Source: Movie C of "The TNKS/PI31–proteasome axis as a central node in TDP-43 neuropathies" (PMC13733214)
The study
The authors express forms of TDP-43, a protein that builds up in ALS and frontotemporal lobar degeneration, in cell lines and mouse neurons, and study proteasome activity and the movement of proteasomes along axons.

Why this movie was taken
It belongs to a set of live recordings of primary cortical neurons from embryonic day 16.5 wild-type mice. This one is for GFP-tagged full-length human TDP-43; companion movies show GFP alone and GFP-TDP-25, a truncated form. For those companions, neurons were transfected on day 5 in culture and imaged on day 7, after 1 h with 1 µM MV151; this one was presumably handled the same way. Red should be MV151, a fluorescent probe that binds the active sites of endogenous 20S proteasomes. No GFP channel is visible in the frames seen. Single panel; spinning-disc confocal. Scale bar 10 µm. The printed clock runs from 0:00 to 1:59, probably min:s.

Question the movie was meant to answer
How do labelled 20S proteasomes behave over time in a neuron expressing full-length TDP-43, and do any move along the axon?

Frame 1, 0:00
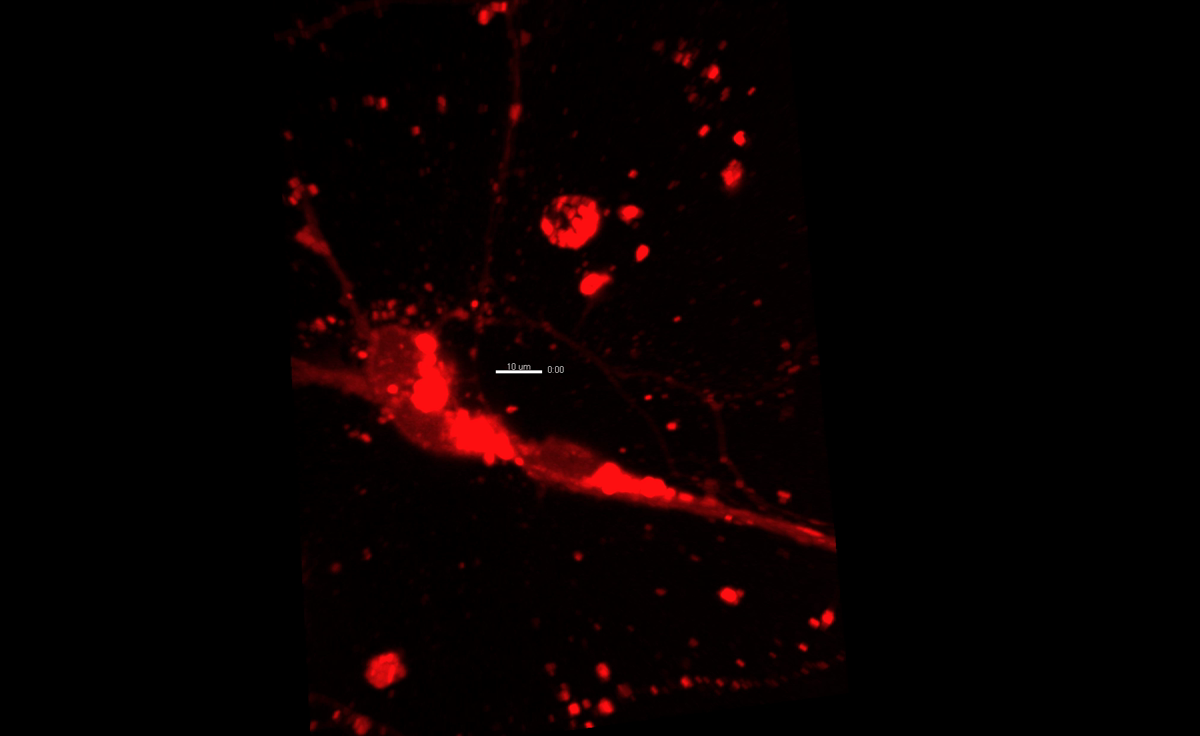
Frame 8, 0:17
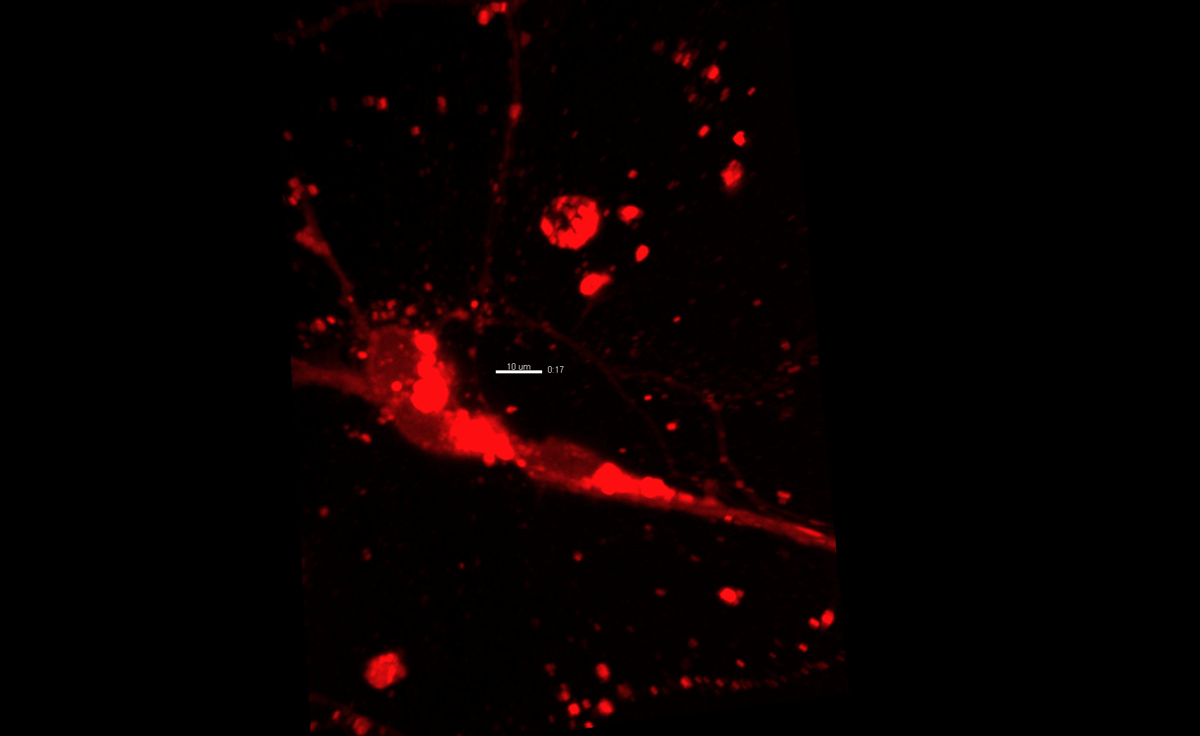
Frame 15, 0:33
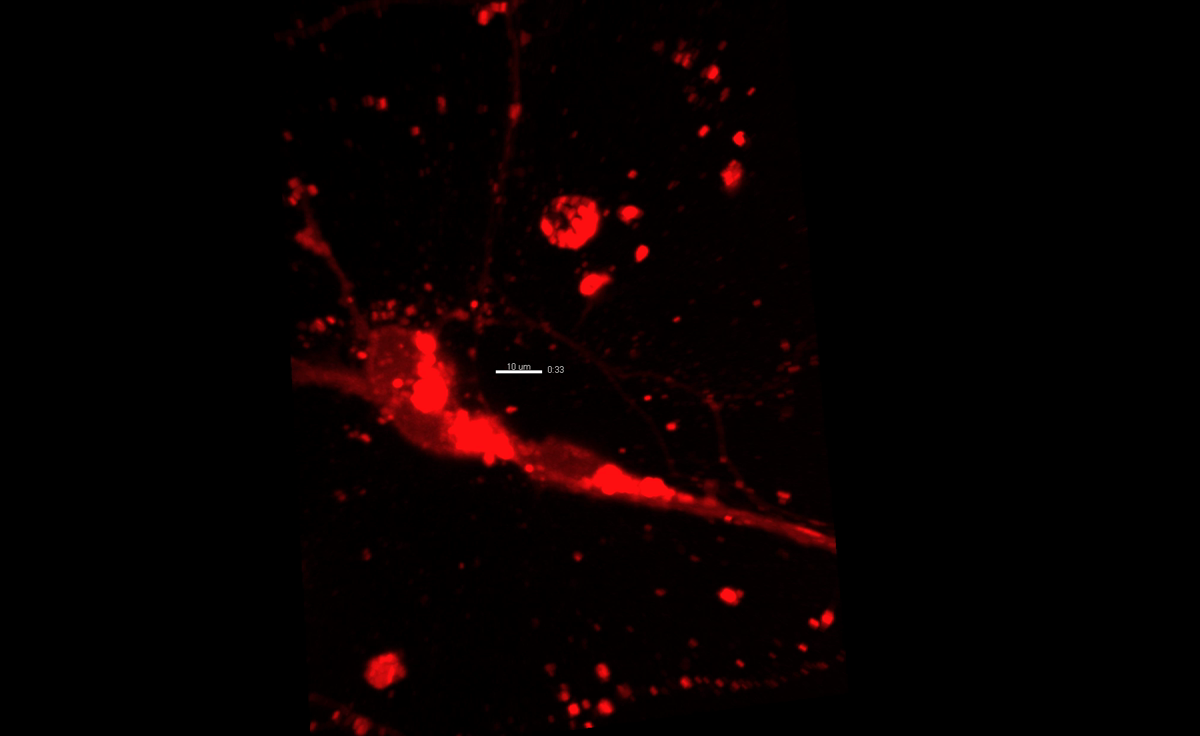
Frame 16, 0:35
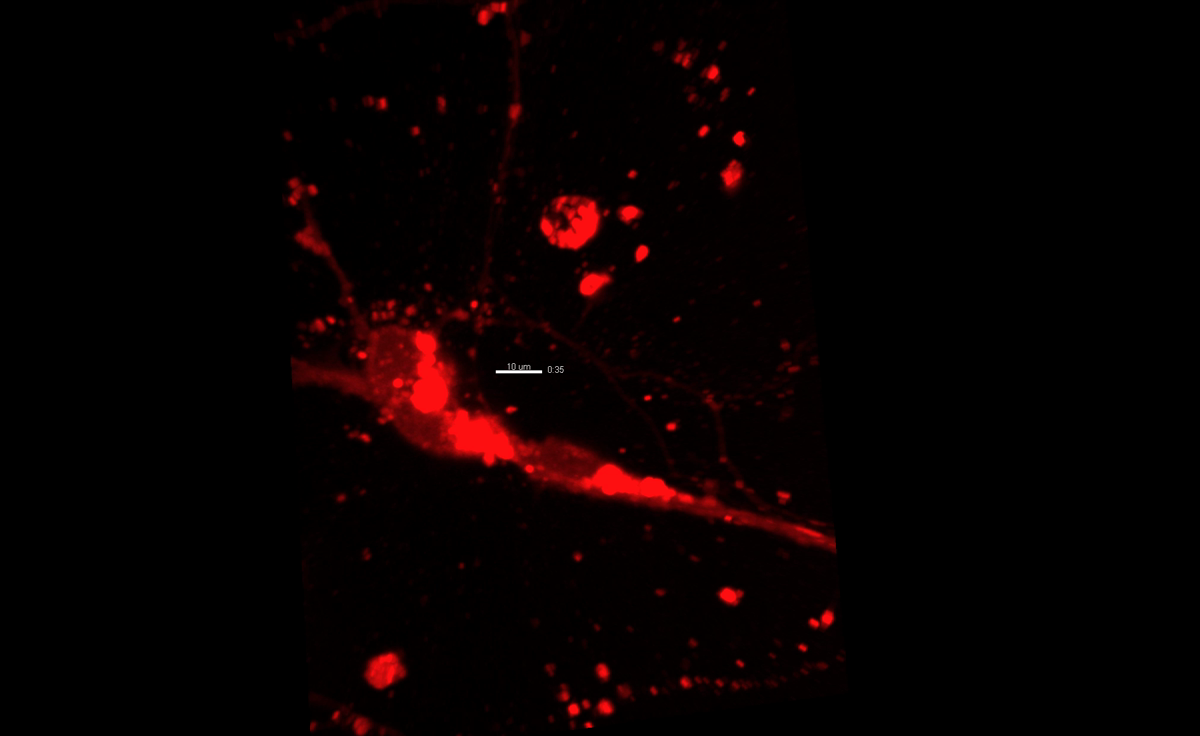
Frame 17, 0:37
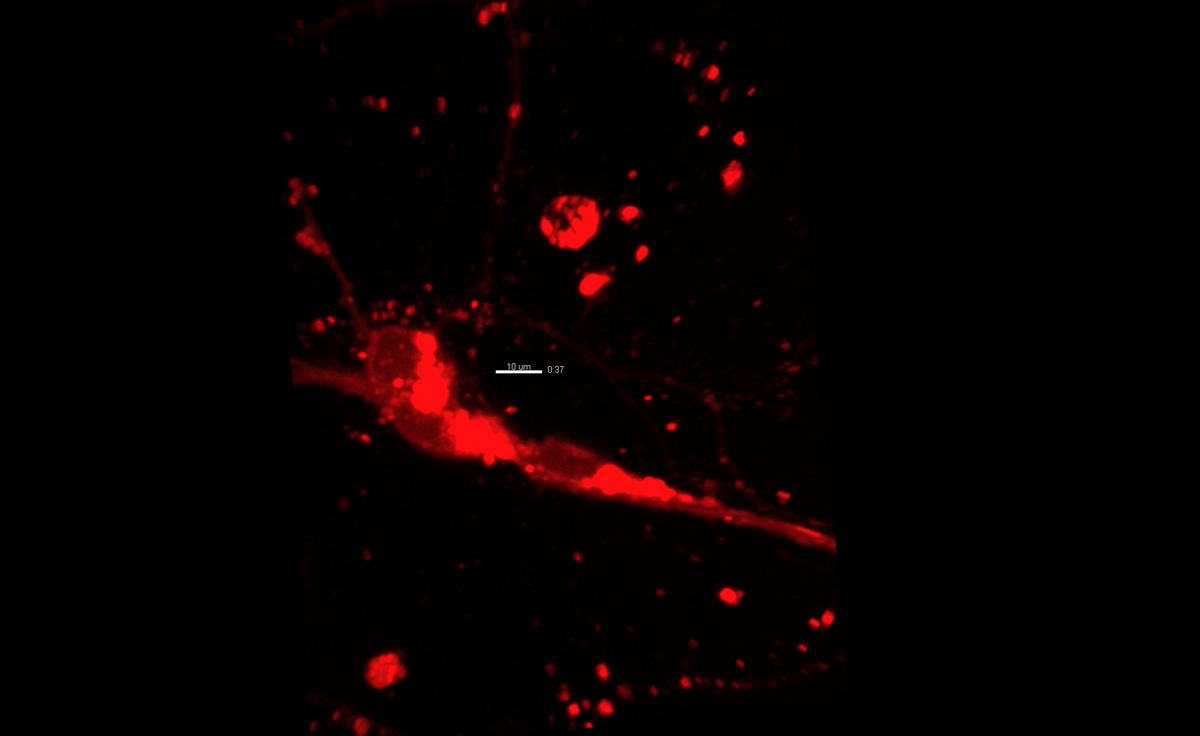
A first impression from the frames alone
One faint MV151-labelled particle makes a slow, strictly one-way run through a branch point and past a bead. The frame-by-frame notes follow this cargo for roughly 33 µm at about 0.3 µm/s on average. It pauses at a bead and never reverses, while the beads along the same neurite stay put. Established knowledge: many fast vesicles move nearer 1 µm/s, whereas late endosomes, lysosomes and autophagosomes often run one way at a few tenths of a µm/s. Inference: the cargo may be a degradative organelle carrying captured proteasomes or free probe, so proteasome transport in this assay may partly report organelle transport. Its identity before and after the branch-point beads is inferred from a continuous path, because it is hidden there and very faint in the contact sheets.

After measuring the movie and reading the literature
Slow one-way run of a proteasome-probe spot
A dim spot marked by a proteasome dye crept about 33 micrometres one way along a thin nerve-cell branch in two minutes, a kind of movement the paper already measures and that a control movie also shows; what carries the spot was not tested.

What cannot be said comes first. Nothing here tests what carries the spot, whether motors drive it, or which way the axon points. That it is one particle on both sides of the branch is inferred from a single crossing.

The observation itself holds. After correcting under one pixel of drift, a kymograph along the neurite shows a track covering 32.6 µm in 119 s, 0.27 µm/s. My first nulls were too lenient, so I repeated them with equal search windows: none of 102 shifted and 111 time-reversed copies reaches the track's score (15.7 against at most 4.8). It halts about 20 s at a bead and shows no backward step above 0.15 µm. Two beads on the path stay put. The 2D check fails in four frames.

At the branch the spot is lost among bright beads for three to four frames. Its brightness falls from about 1185 to 630, then reads 1117 on the next bead. Nothing leaves by the side branch, and exit follows arrival closely. I put one particle at about 80%.

A second, fainter spot travels the opposite way, about 37 µm at 0.31 µm/s. It survives a fair null narrowly (5.98 against at most 5.31 with the first spot masked). The two never cover the same stretch, and a junction lies between them, so two-way traffic in one process is not shown. A suspected follower failed.

Similar runs pass the null in two of four other movies: one in the GFP control and three segments in a wild-type motor-neuron movie, one narrowly. A faint run in a transgenic movie is marginal; a fourth wild-type run I had cited failed; the GFP-TDP-25 neurite showed none. One neurite was traced in each, so this shows that slow runs are not unique to full-length TDP-43, and nothing about rates.

The paper reports moving MV151 puncta, and Fig. S3 gives mean speeds of 0.21-0.33 µm/s. It tracked 10-20 s, and its mean displacements are 3.7-6.3 µm; divided by the speeds these give about 16-23 s, so displacement may largely restate speed (inference). The remaining supplement pages show no transport; main figures could not be opened.

The degradative-organelle idea stays open. LC3 vesicles run at 0.32-0.54 µm/s (PMC11134632), but the paper's labelled proteasomes are as close in speed. Two-colour imaging with LC3 or LAMP1 and a tagged 20S subunit would decide. Verdict: real, ordinary, identity unknown.

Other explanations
1) Late endosome, lysosome or autophagosome carrying proteasomes or probe. For: LC3 vesicles move at 0.32-0.54 µm/s, mostly one way (PMC11134632). Against: labelled proteasomes in the source have equal speeds, so speed cannot decide; no second marker. About 40%, an inference; it is a sub-case of directed transport, not exclusive of it.
2) Two particles exchanged at the branch beads. For: brightness nearly halves; hidden 3-4 frames. Against: exit closely follows arrival; no spot leaves by the side branch. About 20%.
3) Drift, noise, splice. Drift under 1 px; 0 of 213 null copies; one dimmed frame (17) only. Under 2%.
4) Free dye or membrane flow. Compact spot that halts at a bead. Under 5%.
5) State specific to full-length TDP-43. Runs in a GFP and a wild-type movie speak against it, but rates were not compared. About 5%.

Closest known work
Nearest and opened: PMC13733214 (source; passages and S1-S6): same probe, cells and class of motion, similar speeds. What is left as new is only one longer track with a branch crossing and a bead halt. PMC11134632 (opened): LC3 vesicles, 0.32-0.54 µm/s, 85% of moving vesicles retrograde; overlapping speed, different cargo and label. Not opened, abstracts only: PMC5235353 (amphisomes), PMC7478246 (axonal lysosomes), PMC7090381 (signalling endosomes in TDP-43 mice). The PI31 transport paper (source ref. 31) was seen only as cited. An earlier paper on fast axonal transport of proteasomes is recalled from memory; searches did not return it or ref. 31.

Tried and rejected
Drift. Chance track for P1 (40 fair nulls). Side-branch exit (none). Bead brightness as a loading test: slow trends, inconclusive. My own claims withdrawn: follower P3, the 0.59 µm/s run in Movie 1, and two-way traffic in one process (P1 and P2 stretches do not overlap).

